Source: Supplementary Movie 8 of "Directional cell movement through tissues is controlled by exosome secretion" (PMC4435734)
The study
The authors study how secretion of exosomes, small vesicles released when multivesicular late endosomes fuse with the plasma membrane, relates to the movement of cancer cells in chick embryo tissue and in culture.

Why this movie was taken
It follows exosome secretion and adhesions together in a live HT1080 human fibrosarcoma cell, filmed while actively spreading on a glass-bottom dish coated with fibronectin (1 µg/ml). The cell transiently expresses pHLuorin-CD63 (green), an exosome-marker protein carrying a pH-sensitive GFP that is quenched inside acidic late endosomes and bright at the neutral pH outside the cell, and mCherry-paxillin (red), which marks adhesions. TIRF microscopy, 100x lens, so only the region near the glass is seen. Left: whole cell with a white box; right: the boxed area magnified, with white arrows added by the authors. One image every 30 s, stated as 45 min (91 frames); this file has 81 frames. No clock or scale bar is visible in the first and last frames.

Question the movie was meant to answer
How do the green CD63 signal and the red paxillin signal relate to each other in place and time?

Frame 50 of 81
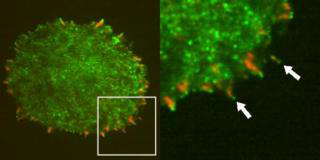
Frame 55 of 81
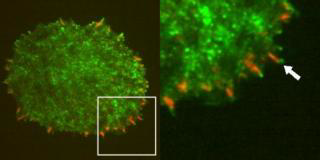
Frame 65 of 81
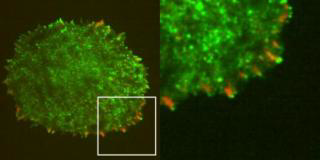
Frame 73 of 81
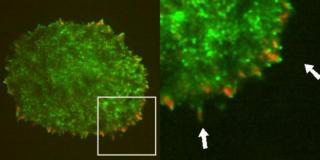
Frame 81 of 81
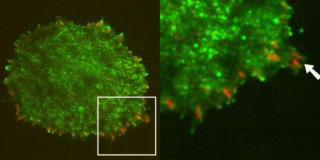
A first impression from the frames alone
CD63 bursts recur at one mature adhesion tip while paxillin persists. Seen: after the adhesion is established, an intense CD63 spot forms at its outer tip near frame 65. The earlier notes record it dropping, flaring again and partly returning over the next minutes while paxillin stays. Inference: the tip may be a reused site of late-endosome fusion, so secretion could maintain or extend adhesions as well as precede them. Closer membrane contact in TIRF could look the same.

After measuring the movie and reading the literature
Exosome-marker flashes repeat at one established adhesion tip
At the outer end of one established adhesion in one spreading cancer cell, the exosome marker brightens strongly three times in about six minutes while the red adhesion signal stays on, but this movie cannot tell repeated exosome release from a fluttering cell edge or from the flicker seen across the whole cell.

The source paper says a flash of the exosome marker CD63 comes before an adhesion forms. The question here is whether the same place flashes again once the adhesion is established, and whether that is renewed secretion.

The decisive tests are missing. The movie has no pH-insensitive CD63 tag, no membrane marker and only one image per 30 s, and none of the three other movies opened pairs these labels in TIRF. So the cause is untested.

The brightening is seen. At one adhesion in one cell, green rises strongly three times: 218 at frame 65, 217 at frame 68 and 200 at frame 76, within 1-2 pixels, while red stays at 80-113. Frame 66 is defocused, but frame 67 is sharp and still low. The tip varies more than 99% of rim and interior sites, though it was chosen because it flickers; a wider-arc test loses frame 76 at stricter thresholds.

It is not unique. With a lenient threshold 6 of 8 other adhesions have three or more events, against 0 of 8 gaps, over unequal durations. Excluding the target, adhesions average 1.75 events per 24 frames and gaps 0.89 (p=0.012), but the difference fades with stricter or baseline-scaled thresholds (p=0.08 to 0.54), and the whole-cell rim shows none.

Three readings remain. A fluttering edge at an anchored corner leads at about 45%: the paper reports CD63 in ruffles, movie 7 shows them, frames 68 and 76 have flares elsewhere on the edge, and a membrane veil passes around frames 76-78. Against it, bursts along the edge are no more synchronous than shifted data, edge position does not follow green, and frame 65 is compact and solitary. Repeated fusion is about 25%: frame 65 fits, but flares last one frame, whereas CD63 fusions in HeLa averaged 107 s and had no preferred sites. General flicker is also about 25%: one-frame events are typical at edge and interior alike. On the wider arc green and red residuals correlate somewhat here (r=0.46), leaving about 5% for an imaging artefact.

The paper plots only bursts before or coincident with formation; Fig. 7a leaves green at tips afterwards without comment, and the Fig. 8 model does not propose repeated release at one tip. The nearest opened result is post-Golgi secretion hotspots beside focal adhesions. Left as new, if true, is recurrence of CD63 release at one established tip. The flares stand for one adhesion; secretion that maintains adhesions is not shown.

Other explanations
1) Repeated late-endosome fusion at the adhesion tip, about 25%. For: compact f65 flare with no red rise; recurrence in place; 8 other adhesions average 1.75 events per 24 frames against 0.89 in 8 gaps (p=0.012, target excluded). Against: one-frame flares; no pH-insensitive tag; enrichment fades with stricter or relative thresholds (p=0.08 to 0.54); HeLa showed no preferred fusion sites. f65 alone could be fusion and the rest not.
2) Cell-wide flicker of CD63 puncta, undersampled at 30 s, coinciding at a brighter place, about 25%. For: one-frame flares are typical everywhere (175 edge and 366 interior events, neighbour-frame residuals 0.22-0.37); adhesion edges are brighter at baseline (104 against 83); post hoc choice. Against: tip SD above the 99th percentile; the target has the highest rate of 17 tracks at 4 of 6 thresholds.
3) Focus, compression, bleed-through or display, about 5%. For: f66 blur; on the wider arc green and red residuals correlate at this adhesion (r=0.46). Against: red deviation -8/+3/+12 against green +95/+75/+86; pooled adhesion correlation only 0.10; interior green steady.

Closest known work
Nearest: PMC6605799 (Fourriere 2019, opened, passages): frequent exocytic events in certain zones near paxillin-marked focal adhesions, in TIRF; same idea of adhesion-linked secretion hotspots. Differs: RAB6 post-Golgi cargo in HeLa, not CD63 endosomes. Left as new if true: repeated CD63 events at one established adhesion tip.
PMC5839777 (Verweij 2018, opened, passages): CD63-pHluorin TIRF; no preferred fusion sites, mean 106.6 s; counts against.
PMC7190671 (Sung 2020, opened, passages): dual-colour CD63 reporter that could decide; restates fusion before adhesion; no recurrence found in passages read.
PMC12803517 (eLife 2026, opened, passages): CD63 at filopodia tips and fusion before filopodia; exosomes stabilise filopodia; no repeated fusion at adhesions found in passages read.
PMC6706427 (opened, passages): late-endosomal MMP14 and matrix degradation at focal adhesions; no fusion timing found.
PMC6070338 and PMC4995097: abstracts only.

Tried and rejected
Enrichment at adhesions. Edge-map permutation: absolute >60, ratio 1.36 (p=0.15) whole movie, 1.94 (p=0.04) from f31, 2.16 (p=0.03) from f58; absolute >45, 1.58-3.35 (p=0.02-0.03); relative >0.6, 0.67, 0.80 and 1.32 (p=0.98, 0.81, 0.35). Per-track test without the target, 8 adhesions against 8 gaps: absolute 35/45/60, p=0.013/0.012/0.083; relative 0.3/0.4/0.5, p=0.023/0.24/0.54. Tracks were hand-placed, of unequal length, from one cell, and no multiple-test correction was made. Whole-cell rim in the small panel: no enrichment (14 adhesion and 29 other events, ratio 1.16, p=0.43), at low resolution.
Edge synchrony as proof of ruffling: failed. Edge advance as cause: r=-0.11. Paxillin as membrane control: rejected, it is not a membrane marker. Blur at f66 as sole cause of the drop: rejected, f67 is sharp and low. First script failed on an import. The edge mask is distorted near white arrows at a few angles.

